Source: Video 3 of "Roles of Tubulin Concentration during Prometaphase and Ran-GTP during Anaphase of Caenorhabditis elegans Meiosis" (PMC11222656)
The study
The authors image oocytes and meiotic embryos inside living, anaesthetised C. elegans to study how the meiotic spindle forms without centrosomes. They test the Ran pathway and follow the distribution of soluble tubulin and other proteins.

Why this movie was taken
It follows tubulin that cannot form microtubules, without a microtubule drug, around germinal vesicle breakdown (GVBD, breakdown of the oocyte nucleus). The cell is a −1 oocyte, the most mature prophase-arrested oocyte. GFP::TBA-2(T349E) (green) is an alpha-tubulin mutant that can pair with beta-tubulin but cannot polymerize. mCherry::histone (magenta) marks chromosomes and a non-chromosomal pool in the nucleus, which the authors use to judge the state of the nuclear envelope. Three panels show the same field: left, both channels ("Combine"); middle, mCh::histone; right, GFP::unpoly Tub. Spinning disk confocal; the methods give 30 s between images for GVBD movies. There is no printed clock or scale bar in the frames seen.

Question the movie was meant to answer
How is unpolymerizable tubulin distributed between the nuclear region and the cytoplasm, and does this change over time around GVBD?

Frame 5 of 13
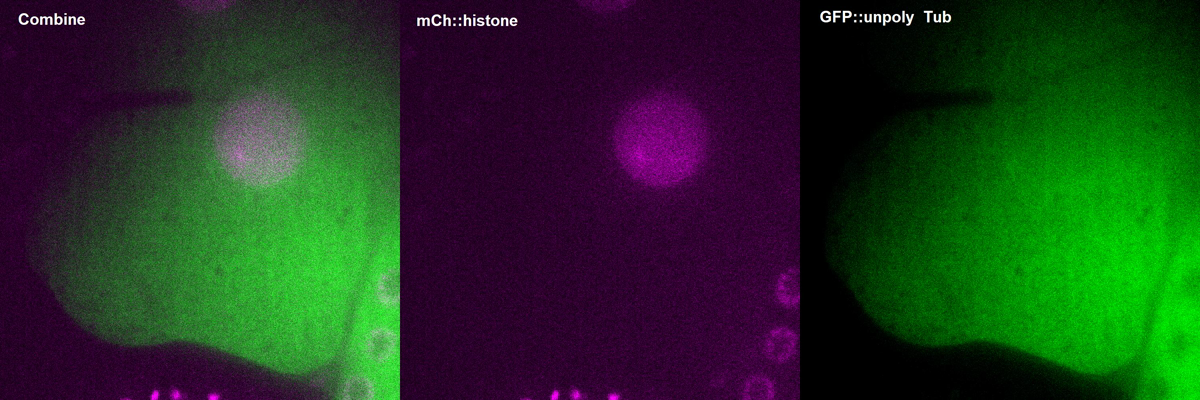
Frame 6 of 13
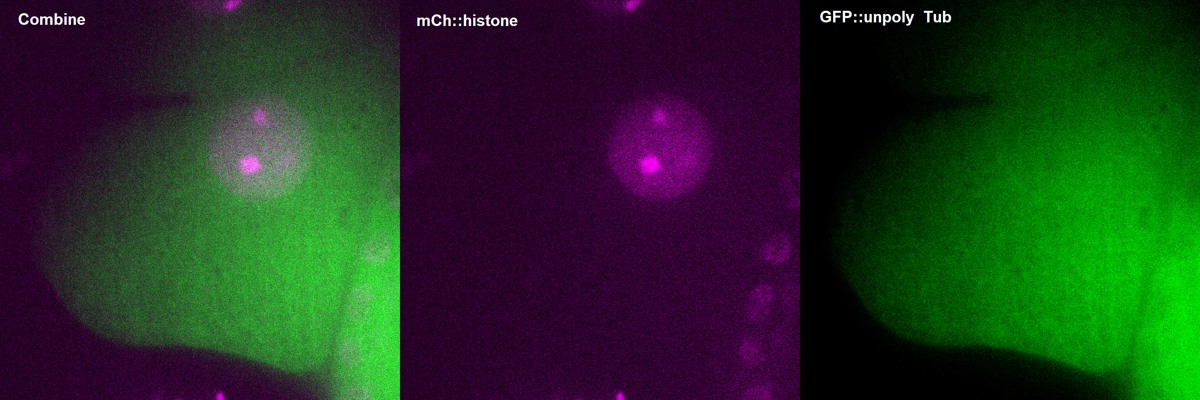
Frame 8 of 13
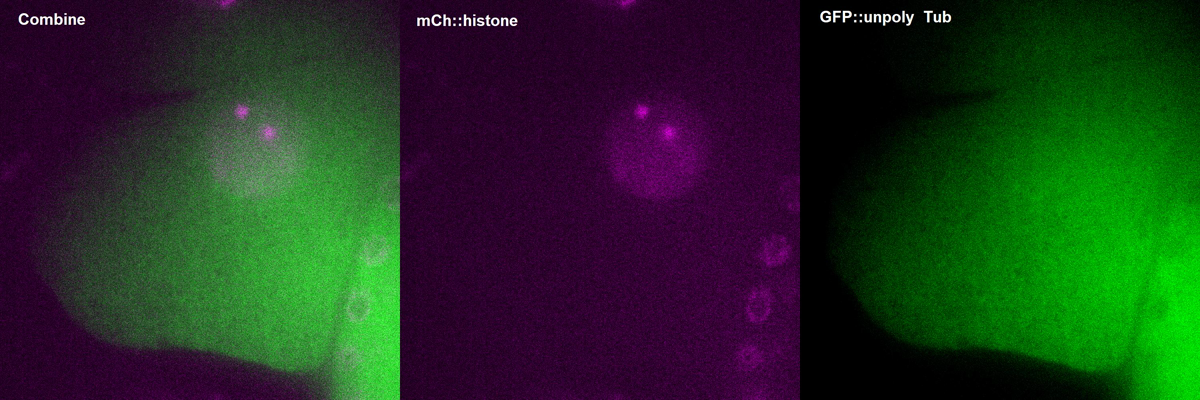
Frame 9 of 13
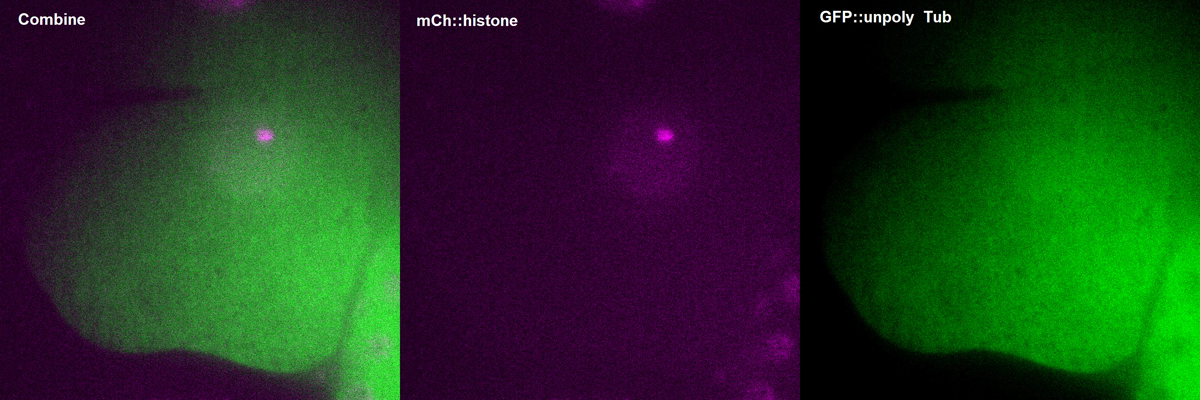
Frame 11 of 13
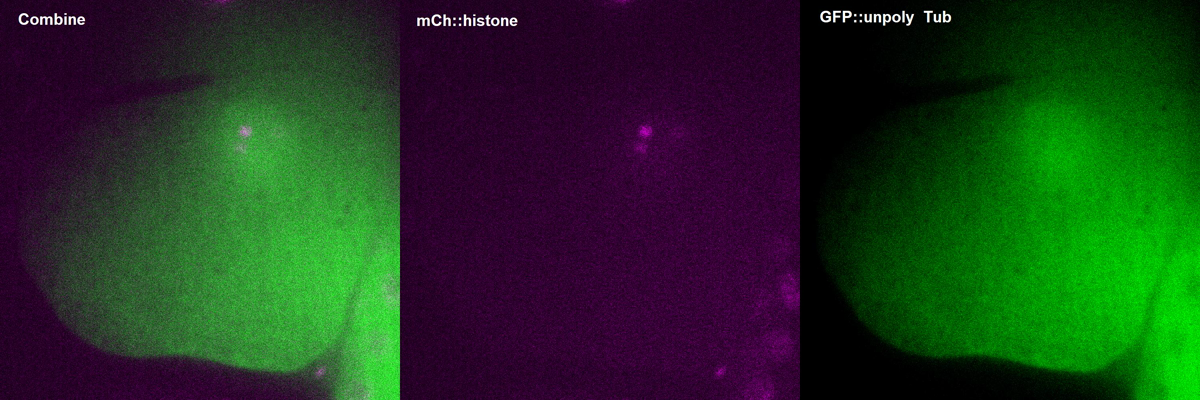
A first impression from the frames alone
Tubulin enrichment starts while free histone is still partly retained. Seen: a round histone remnant still marks the nucleus in frames 8–9, and tubulin there already changes from about equal or slightly below cytoplasm to slightly above it. Histone leaves while tubulin gathers, so the region treats the two proteins in opposite ways. Inference: the concentrating condition exists when the envelope has only begun to leak and does not need full mixing with cytoplasm. Import through a partly working envelope is therefore still a candidate, alongside binding or organelle exclusion within the remnant.

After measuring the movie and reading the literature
Tubulin gathers before free histone fully leaves
As the worm oocyte nucleus starts to leak, free tubulin builds up inside it while a little of the free histone is still leaving; the source paper already plots this overlap, and its non-tubulin test protein does much the same.

What limits this finding comes first. Only one oocyte shows tubulin that cannot polymerize at breakdown, the overlap rests on one frame, and neither cause nor mechanism can be tested in these files.

Before the oocyte nucleus breaks down, histone not bound to chromosomes fills it and tubulin is largely kept out. The first reader proposed that tubulin begins to exceed the cytoplasm while some histone is still inside. In this oocyte (1 of 1) the order is real. Free histone stays high through frame 7, falls to about half in frame 8, to about a quarter in frame 9, and reaches its floor by frame 10. The tubulin step across the nuclear edge is slightly negative in frames 1-7, near zero in frame 8, +6% in frame 9, and +15% by frame 12. Frame 9 is positive in all 36 choices of centre and radius. Against it, the same fit elsewhere in the cytoplasm scatters by 5-7%, so frame 9 alone would not convince; the steady baseline and rise do. Frame 8 is parity, not excess.

A tubulin-sized GFP tetramer behaves similarly but less cleanly. In Video 5 its edge step turns positive as the last part of the histone drains, within noise, and a second measure puts the excess earlier. In Video 10, two of two mitotic nuclei exceed the cytoplasm before histone is lowest, one of them before histone falls at all, but chromatin histone confuses that comparison.

The inference is partly supported. Complete mixing is not needed. But 'only begun to leak' is too strong: about three quarters of the free histone has gone at the first clear excess. Opposite movement is not evidence of sorting: histone drains towards equality and tubulin fills towards a partition above one, so the curves should overlap. Import stays possible but is poorly supported: the tetramer enriches too, enrichment grows after histone is gone, NPP-6 leaves the envelope at breakdown, and enrichment returns at metaphase II without a nuclear envelope. Organelle exclusion behind ER sheets fits best, yet ribosomal protein, HALO and charge variants show it is incomplete.

The source paper already plots this. In Fig 4C, for this probe in ten oocytes, tubulin and histone are both about 1.02 one minute before time zero, and at zero tubulin is 1.10 with histone about 1.015. Figs 3D and 4B show similar crossings. I found no sentence stating it, but the data are there. This is a correct reading of a published curve.

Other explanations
Active import through partly working pores (about 10%). FOR: excess begins with some histone still retained; right V10 nucleus rises first. AGAINST: GCN4-pLI was not designed as import cargo; enrichment keeps growing after histone is at its floor, f10-f12; NPP-6 leaves the envelope at GVBD and enrichment returns at metaphase II without a re-formed envelope. Not directly tested; cryptic import of GCN4-pLI is possible.
Tubulin-specific binding in the remnant (about 9%). FOR: Hayashi 2012, Métivier 2021 as described by the paper. AGAINST: the GFP tetramer. May add to partition.
Loss of nuclear export of tubulin (about 5%). FOR: the paper gives export as a possible reason for low tubulin before GVBD. AGAINST: gives parity, not excess.
Optical artefact of shading, mixed focal planes or chromosome blur (about 6%). FOR: frame 9 lies inside the spatial null; spinning disk crosstalk compresses ratios (Fig S3). AGAINST: frame 9 positive in all 36 settings, steady rise, paper N=10.

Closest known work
Nearest: PMC11222656 (source, opened): same probe, event and overlap, plotted in Figs 3D, 4B, 4C. Left as new: nothing beyond putting the overlap into words. PMC11042349 (its preprint, opened at matching passages): same content. PMC12495482 (opened at matching passages): fenestrated ER sheets around the spindle admit tubulin dimers and exclude membranes; no histone-tubulin timing. PMC10216430, PMC8834467 (search abstracts only): Dictyostelium envelope becomes permeable to tubulin while membranes stay; no excess claim seen. PMC10355831 (abstract only): stepwise pore disassembly in C. elegans zygotes. Hayashi 2012, Yao 2012, Schweizer 2015, Métivier 2021 and Lénárt 2003 were not returned by search and are cited only through the source paper.

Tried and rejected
Linear background: false 1.06-1.11 ratio before GVBD, rejected. Histone segmentation fails from frame 10, later centres set by eye. Frame 13: cell shape changed, not used. V5 disc ratios above 1 from f18 overstate early excess because the edge step stays negative to f22. V10 now quantified, but chromatin condensation confuses free histone, so it is weak support only and cannot time the free pool. V4 has no GVBD in the viewed frames. First call failed on a missing module.

